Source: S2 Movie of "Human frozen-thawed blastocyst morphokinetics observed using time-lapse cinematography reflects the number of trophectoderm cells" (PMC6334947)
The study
The authors thaw 38 surplus human blastocysts, frozen 5 or 6 days after fertilization and donated by infertility patients, and film each in culture. They then fix and immunostain the embryos to count inner cell mass (ICM) and trophectoderm (TE) cells, and ask whether behaviour after thawing is related to cell number.

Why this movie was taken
It is one of three representative time-lapse videos of single embryos. One blastocyst is filmed in a Primo Vision time-lapse incubator (37 °C, 5% O2, 5% CO2, 90% N2), in medium under mineral oil that is not replaced. No drug or genetic treatment is given. The image is transmitted light, greyscale, a single view, with no fluorescent marker; the Oct4 and Cdx2 staining was done only afterwards. In the study, images were taken every 5 min for 22 h. No clock or scale bar is visible in the frames supplied. A blastocyst consists of ICM and TE and lies inside the zona pellucida.

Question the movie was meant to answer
How do the size, shape and position relative to the zona pellucida of this blastocyst behave over time in culture after thawing?

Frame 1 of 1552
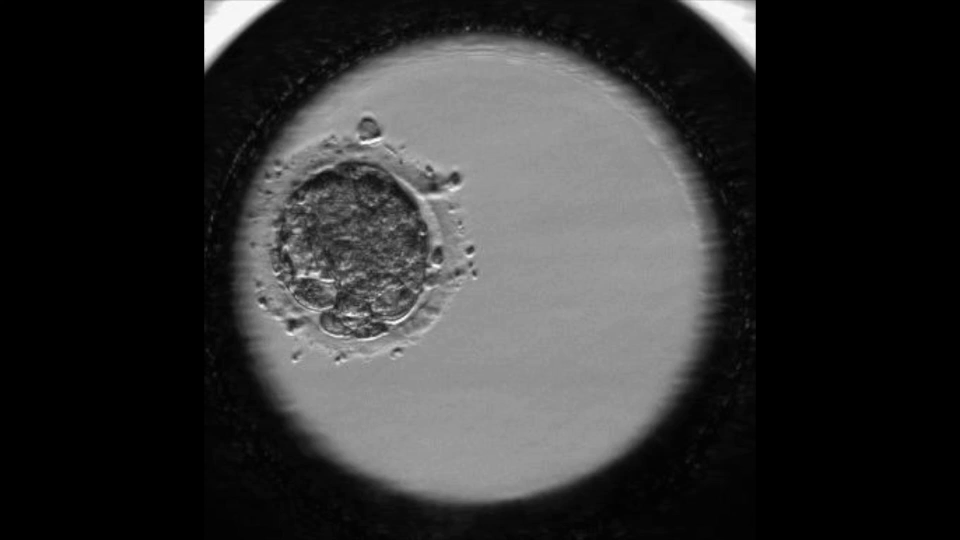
The human blastocyst is a fluid-pumping epithelium wrapped around a small stem-cell cluster. Trophectoderm (TE), the future placental lineage, forms the outer wall; the inner cell mass (ICM), which gives rise to the embryo proper, sits against it inside. From other work, TE Na⁺/K⁺-ATPase drives ions inward, water follows partly through aquaporins, and tight junctions hold the fluid in as a blastocoel. Its pressure stretches the TE and thins the zona pellucida, the glycoprotein coat the embryo must leave before implanting. Freezing and thawing dehydrate and rehydrate the cells and usually empty the cavity, so the movie tests whether this embryo can reseal, re-expand, perhaps collapse again, and hatch.

At the start the embryo appears largely deflated: a compact, dark, granular mass with no clear blastocoel, so ICM and TE cannot be told apart. The zona is still thick around it, with a narrow gap along one side, which fits low internal pressure. Several rounded cells or large fragments bulge at one pole, some beyond the main contour; they may be loosely attached or excluded blastomeres, or cells damaged by thawing, and a still image cannot decide. The small bodies on the zona's outer surface are probably leftover cumulus or corona cells. Viability is not yet shown; renewed cavity growth would be the first strong sign.

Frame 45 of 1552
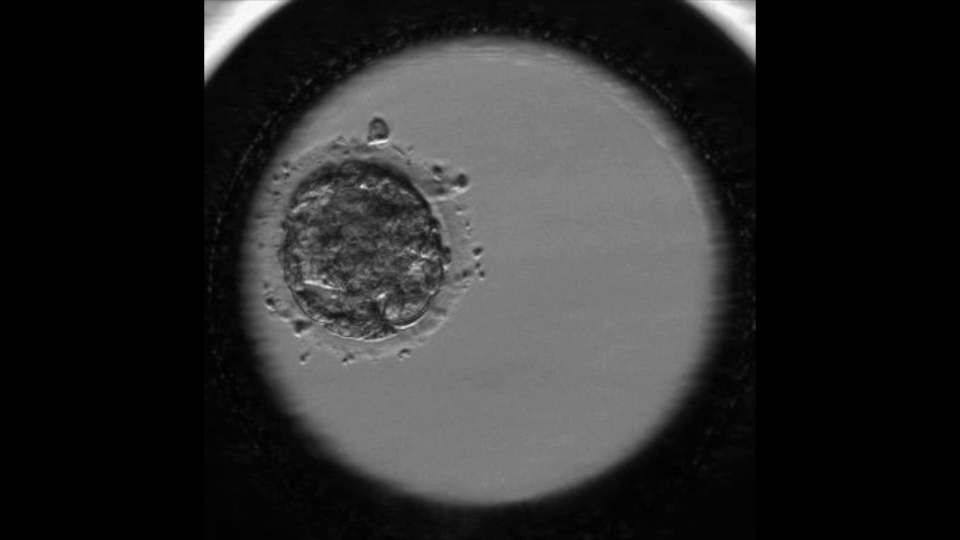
The blastocyst is starting to re-expand inside its coat, the first sign that it is recovering from the thaw. The embryo widens gradually and the gap along its side closes until its surface presses against the inner zona. The zona's outer outline, marked by the attached bodies, keeps its size, so the embryo is filling slack space and not yet stretching the coat.

Most of the cells bulging at one pole flatten into a smooth common contour, which makes it less likely that all of them were excluded or dead. One large rounded profile still stands out there. Inward pressure pushing the TE outward, or cells re-adhering and spreading, could explain this.

More cell borders show near the rim while the core stays dark, with no clear cavity. Small fluid pockets are probably forming between cells as TE ion pumping resumes, but simple rehydration of the cells could contribute. Continued growth into one large cavity would favour pumping.

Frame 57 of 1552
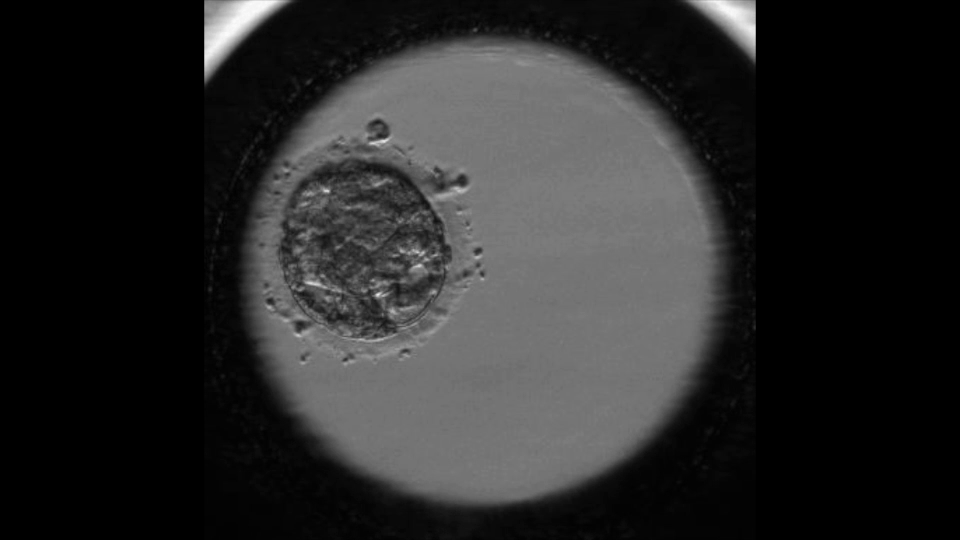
The embryo is still slowly filling its coat, and most of the change is now inside. The large rounded profile that stood out at one pole broadens, and the cleft beside it becomes less sharp as its outer face joins the smooth contour under the zona. This favours a cell, or a small fluid-filled lobe, being pressed outward and taken into the wall rather than excluded, although one view cannot separate the two.

Long, fine borders now cross the formerly uniform core, and paler patches lie beside the former bulge. Fluid is probably collecting between cells and pulling folded TE sheets apart, as expected if ion pumping and junctional sealing are returning; cell shifting or a changed focal plane could also expose such borders. No single blastocoel or distinct ICM is visible yet. The embryo's width rises only slightly and the zona stays thick, so pressure is probably still too low to stretch it.

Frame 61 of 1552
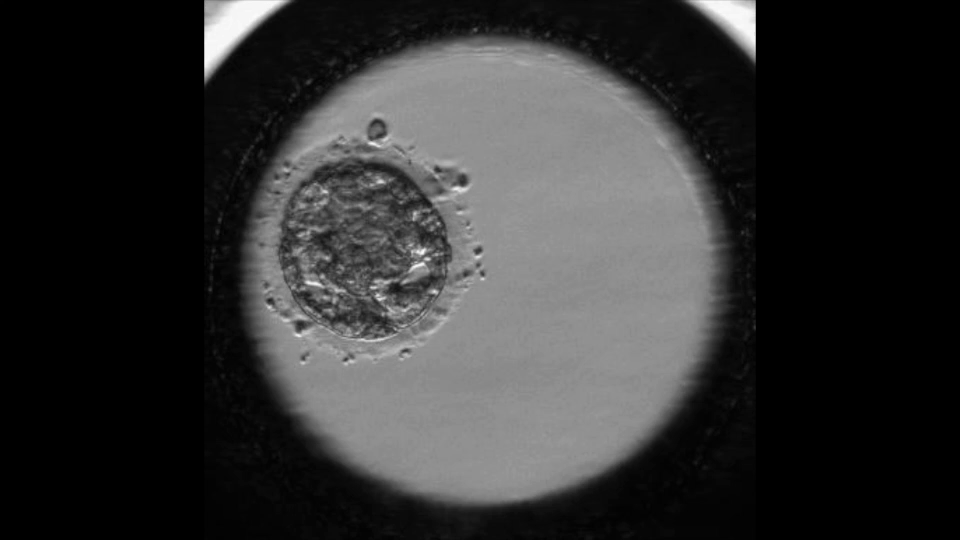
The embryo does not measurably swell in this interval, but its interior keeps rearranging. Beside the former bulge, the scattered pale patches give way to one sharper, wedge-shaped clear space bounded by dark cells. The whole field also brightens, but that would not create such a crisp local edge. This is probably a small fluid pocket opening or merging between cells, an early step toward a blastocoel; a smooth cell face turning into focus could look similar.

The fine border that crossed the core is no longer distinct, so my earlier reading of it as a TE sheet being pulled apart was too strong; it may have been a transient fold or a focal effect. The oblique cleft that sets off the lobes near the former bulge persists, suggesting that the embryo is still folded.

The outer contour and thick zona hold steady. Any fluid gained is therefore too little to resolve as expansion, or is redistributed between existing spaces, and there is still no sign that pressure is stretching the coat.

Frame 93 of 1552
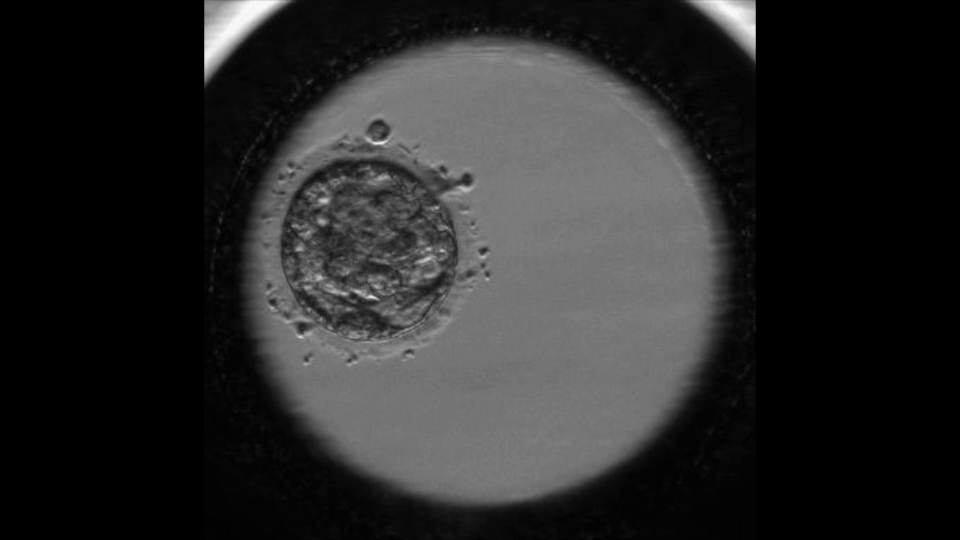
The blastocyst has resumed slow swelling, and its outer cells are fitting more smoothly against the zona. The embryo widens by a few percent and the small kink in its wall beside the clear wedge rounds out, as expected if internal pressure is pressing the TE outward. The zona stays thick, and any stretch is too small to separate from slight drift of the whole embryo.

The wedge-shaped space changes outline but persists, which favours a real fluid pocket over a momentary focal effect. The neighbouring lobe becomes paler and smoother beneath a thin outer wall, so TE cells there are probably spreading over fluid. Next to the pocket, a rounded cell or cell cluster gradually stands out from the dark core. Fluid separating it from its neighbours could expose it, as could a rise into focus; its position alone cannot identify it as ICM.

The spaces have still not joined into one clear blastocoel, so the embryo is probably early in cavity rebuilding.

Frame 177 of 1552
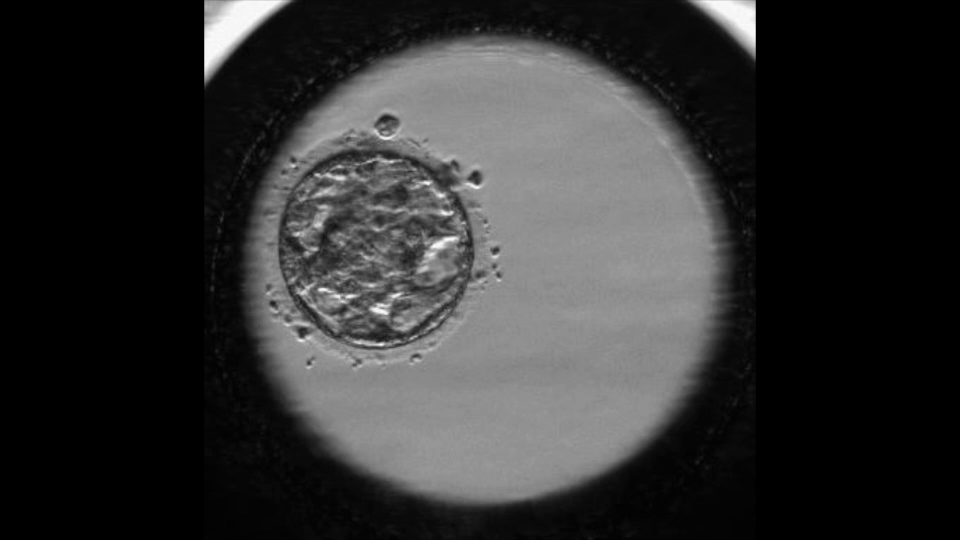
The blastocyst is now expanding steadily enough to load its coat. Its diameter grows by about 12%, which for a near-sphere means roughly 40% more volume. For the first time the zona yields: bodies attached on opposite sides move apart by about 5%, and the coat between them and the embryo thins. Sustained swelling against this resistance favours TE ion pumping behind a working seal over simple cell rehydration.

Fluid still appears to collect in several places. A pale pocket near the wall enlarges and gains a sharp, smooth edge, and another opens on the opposite side of the dark core. The rim smooths into a thin, continuous layer, so TE cells are probably flattening as the wall stretches, although oblique folds persist at the former bulge.

The rounded cluster I noted earlier does not remain distinct, so it was probably a passing arrangement or focal effect. Neither a single blastocoel nor an ICM can be identified yet.

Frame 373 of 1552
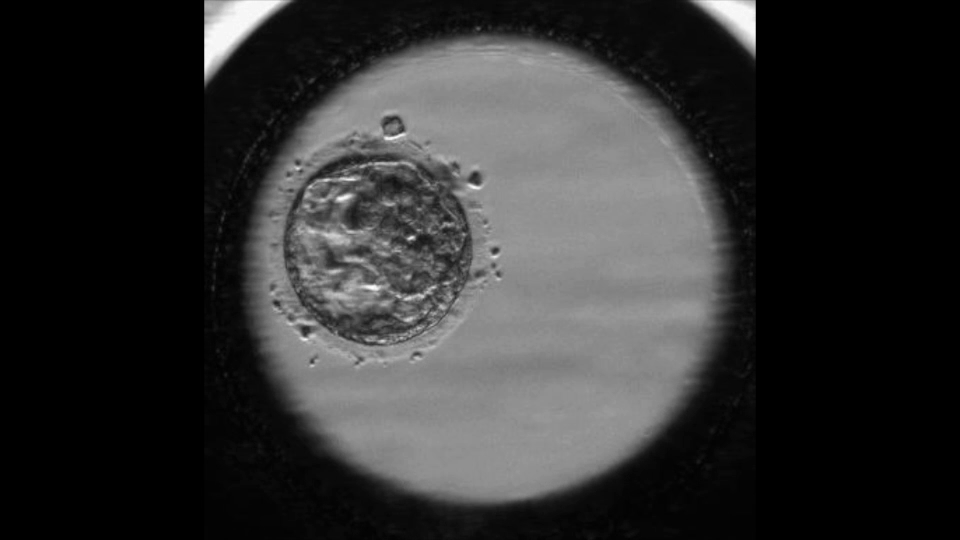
The blastocyst contracts twice, then begins pumping itself back up. Early in the interval, within about 25 min, it loses some 8% of its width, perhaps a fifth of its volume; the sharp pockets vanish, the wall buckles, and the gap to the zona's outer edge widens again as the coat is unloaded. Fluid has probably escaped through a brief breach in TE junctions under pressure, with TE contraction as another possible trigger. The wall smooths and regains a little, but the embryo then shrinks again, more slowly, to its smallest size of the interval, about 10-12% below its earlier width, with a deeply notched wall. Only after this second contraction does it round out and widen steadily, ending about 4% short of its earlier width. That recovery argues for resealing and continued pumping rather than cell death, although the first seal evidently did not hold.

The refilled interior is now more polarized: a dark, granular cell mass gathers on one side, where the clear pocket had been, facing a paler, striated region opposite. Fluid is probably collecting into a larger blastocoel there, still crossed by folds or strands. The mass may include the ICM, but collapsed TE could contribute.

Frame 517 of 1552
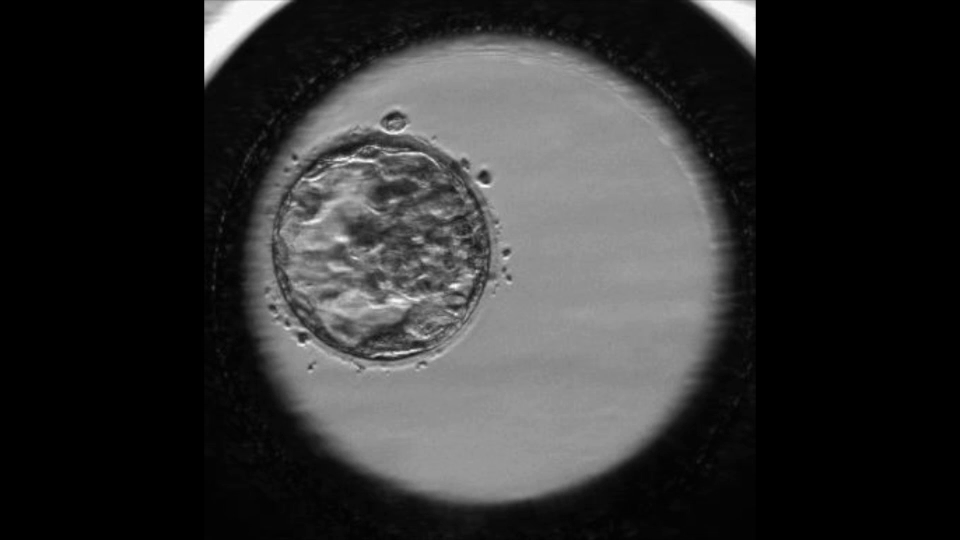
The blastocyst pumps itself up without another visible collapse, passing its pre-collapse size. Its diameter grows fairly steadily by about 16%, which for a near-sphere means over half again as much volume. Bodies attached on opposite sides of the zona move about 7% apart and the coat between them and the embryo thins clearly, so the swelling now both stretches and compresses the zona. Sustained growth against that load strongly supports a resealed TE with active ion transport; rehydration alone would not readily explain it.

TE cells flatten along the rim into thin, lens-shaped profiles, though a wavy fold persists at the former bulge. The dark mass loosens: rounded cells briefly stand out at its edge, then its border blurs and paler streaks enter it. Much of it was therefore probably folded TE being drawn apart, so my polarized reading was too simple. A sharply outlined cell patch emerges against the wall nearby, but whether it is ICM or thick TE remains open, as does whether the fluid forms one cavity.

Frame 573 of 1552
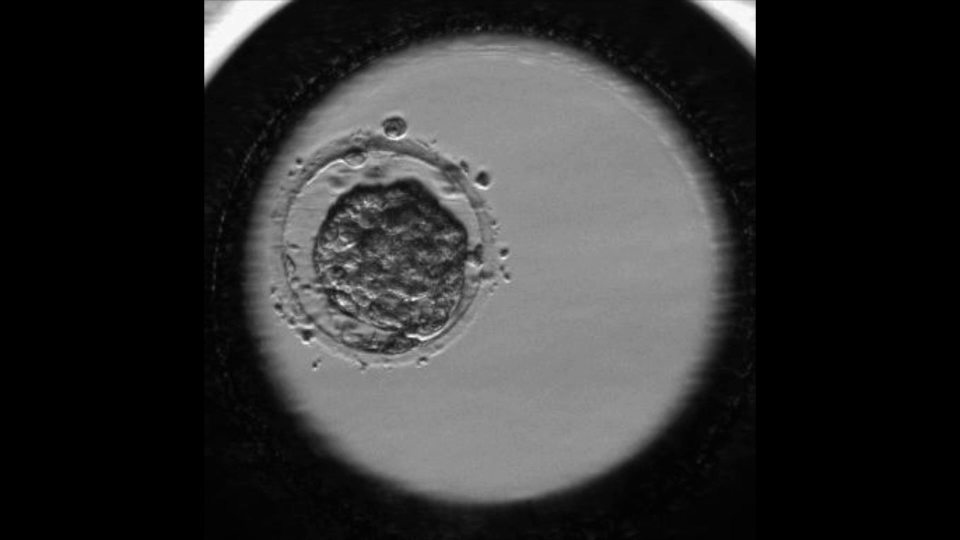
The blastocyst collapses far more deeply than before. For most of the interval it holds a near-constant size against the stretched zona. Then it pulls away from the coat, unevenly at first, and rapidly shrinks to a compact mass about 30% narrower, having lost roughly 60-65% of its volume if near-spherical. Blastocoel fluid probably escaped through TE junctions that gave way under pressure, with actomyosin contraction possibly drawing the sheet inward; the movie cannot say which came first. The rounded, lobed contour shows cells gathering together rather than scattering, but only re-expansion would show that they survive.

The zona recoils just 3% or so and thickens, so it stays wide around a large fluid-filled gap and no breach is visible.

A rounded body, some lens-shaped profiles and a group of cells stay against the zona as the embryo withdraws. Part of what I called flattened TE, and probably the fold at the former bulge, was therefore likely excluded cells or fragments squeezed against the coat.

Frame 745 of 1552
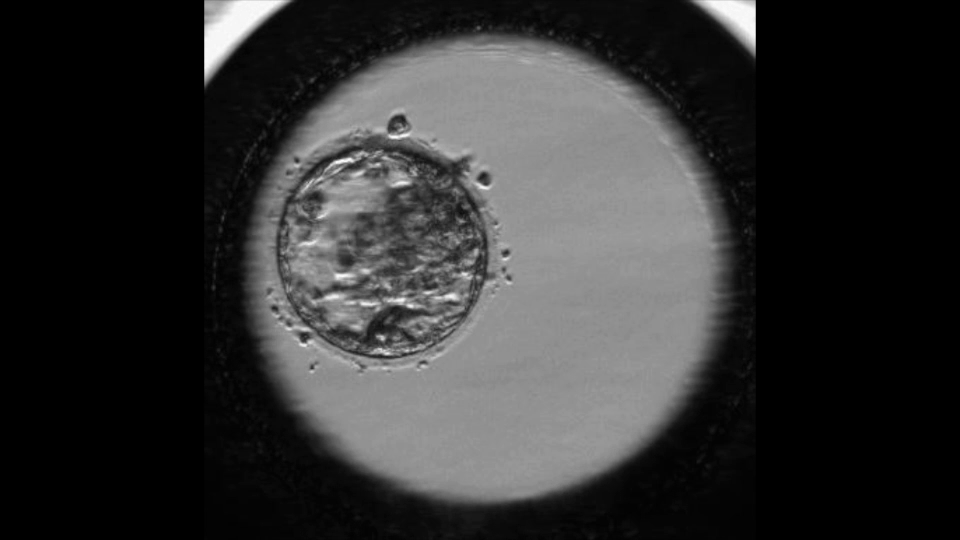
The blastocyst survives its deep collapse and pumps itself back up. It first shrinks a little further, to its smallest size in the movie so far, about 35% narrower than before the collapse. Within half an hour of that minimum its diameter rebounds by about a quarter as it re-occupies the empty coat; refilling is then slower but steady, and stalls late in the interval. From the minimum, diameter rises by almost half, or roughly threefold in volume if near-spherical. TE junctions have probably resealed while ion transport continued. The zona lags behind: it keeps recoiling by about 2% while the embryo is small, then is stretched again by 3-4% as the embryo presses on it, which suggests a slowly relaxing, viscoelastic coat.

Several small clear spaces open on one side and largely join into a broader clear region, probably the re-forming blastocoel. The TE beside it thins into a smooth rim, while a dark granular mass persists opposite. The mass may contain the ICM, but overlapping TE could still contribute. Rounded cells remain within or across the clear region.

The cells left against the zona are squeezed flat again, and an arched fold reappears by the group at the former bulge. The TE may be indented over these trapped cells, so the fold need not consist only of excluded material, as I suggested. Outside the zona, beside one attached body, a small tuft protrudes and withdraws between images late in the interval, so living cell material may reach the outside there; whether it belongs to the embryo or to corona cells is open.

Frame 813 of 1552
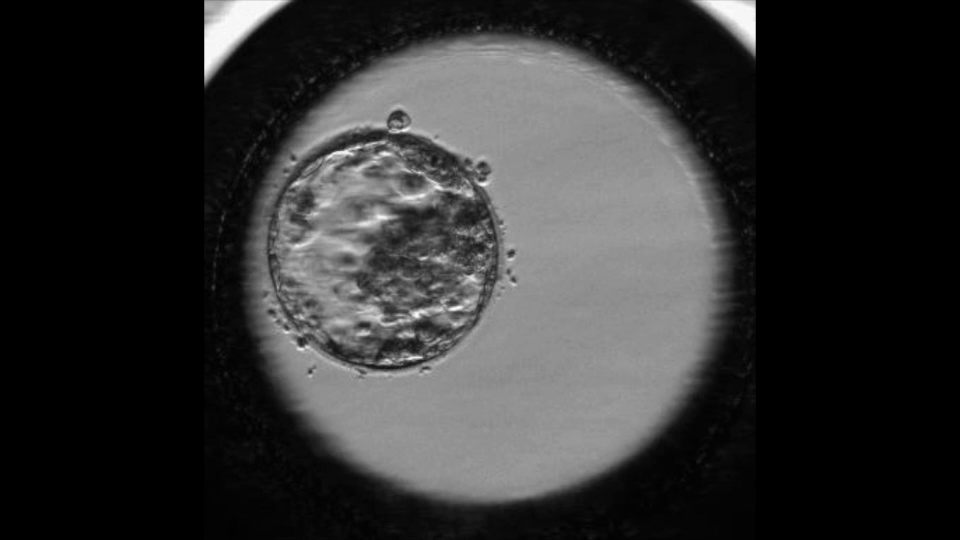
The blastocyst keeps pumping and now loads its coat again, with no visible collapse. Its diameter grows steadily by about a tenth, or roughly a third more volume if near-spherical, ending about 5% wider than at its fullest before the deep collapse. Bodies attached on opposite sides of the zona move about 4% apart while the coat thins to a narrow band, so the resealed TE is probably holding substantial pressure.

The clear region widens and the dark mass draws into a better-bounded block against one side, which favours one dominant blastocoel. That block is a candidate for the ICM, but it is broad enough that overlapping TE may contribute.

The arched fold at the former bulge flattens into a low pad, as expected if pressure is squeezing a compliant TE indentation and any trapped cells against the zona. Elsewhere along the wall, a lens-shaped granular group becomes sharply marked off from the cavity, late in the interval. It may be excluded cells caught between TE and zona, or a thick part of the wall. Just outside the zona beside it, the attached body briefly reaches back toward the coat and gains small lobes in the last few images. Cell material pressed through a small gap in the zona could do this, as could an active corona cell; no clear opening is seen.

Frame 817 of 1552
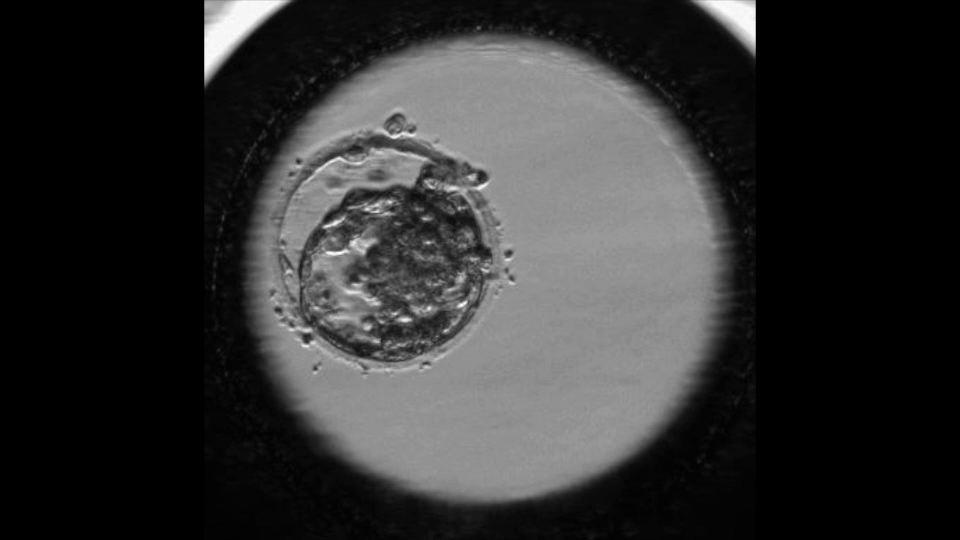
The blastocyst abruptly collapses again, losing about 22% of its diameter, or roughly half its volume if near-spherical, within a single 5-min step. Blastocoel fluid has probably escaped through a TE or junctional breach under pressure, possibly with actomyosin contraction. The wall withdraws mainly from the pole next to the cavity and buckles there, while the opposite wall stays near the zona. A paler remnant of the blastocoel persists beside the contracted dark mass, so emptying is incomplete. Relieved of load, the zona recoils 3-4% and thickens.

Flattened bodies stay behind on the inner zona and others lie in the gap, supporting exclusion of some cells or fragments. The granular lens-shaped group now bunches into a bridge that still joins the embryo and appears to cross the zona to the bodies outside. A faint streak has run through the zona at this place since the first frame, so the path is probably older than this collapse: a pre-existing gap or a corona cell strand now lined up with trapped cells, perhaps with early herniation. Overlap in one view could mimic a true crossing. Embryo recovery is not yet shown.

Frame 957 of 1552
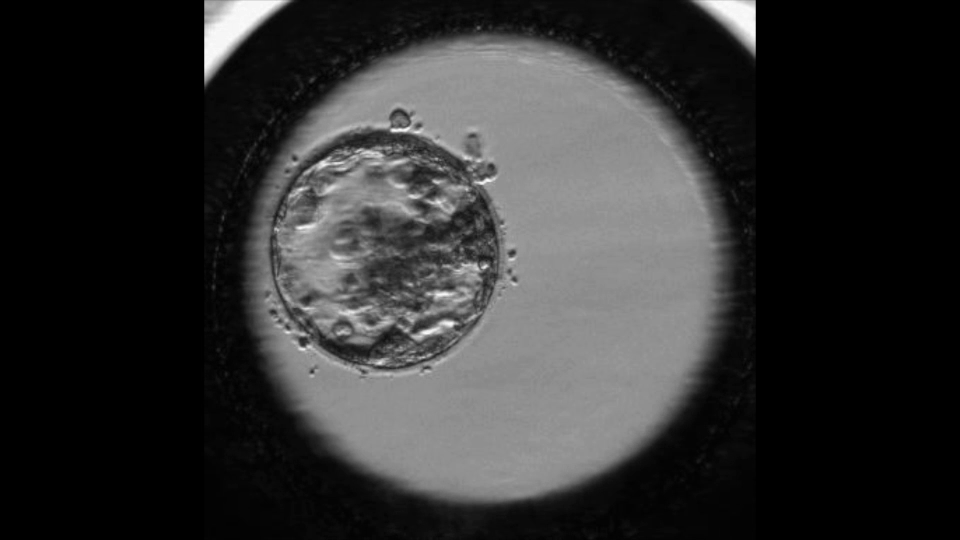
The blastocyst reseals again and refills without another visible collapse. It swells first into the empty pole, closing the gap with the zona, then keeps growing steadily against the coat. Diameter rises by about a quarter, roughly doubling the volume if near-spherical, while the zona thins and stretches about 3%, regaining what it lost on recoil. Repeated recovery supports continued TE ion pumping and repairable junctions.

The clear blastocoel widens as the dark mass spreads into strands and rounded profiles toward the opposite wall. Some of that block was therefore probably folded TE, which weakens it as a discrete ICM candidate.

The granular cell group that formed the bridge briefly bunches in the gap, then is pressed against the zona as the embryo fills it. Late on, a new pale body appears outside the zona at that crossing. Pressure may be squeezing cells or fragments through a small opening, though a body drifting into focus could look similar. The main embryo remains inside, so hatching is not shown.

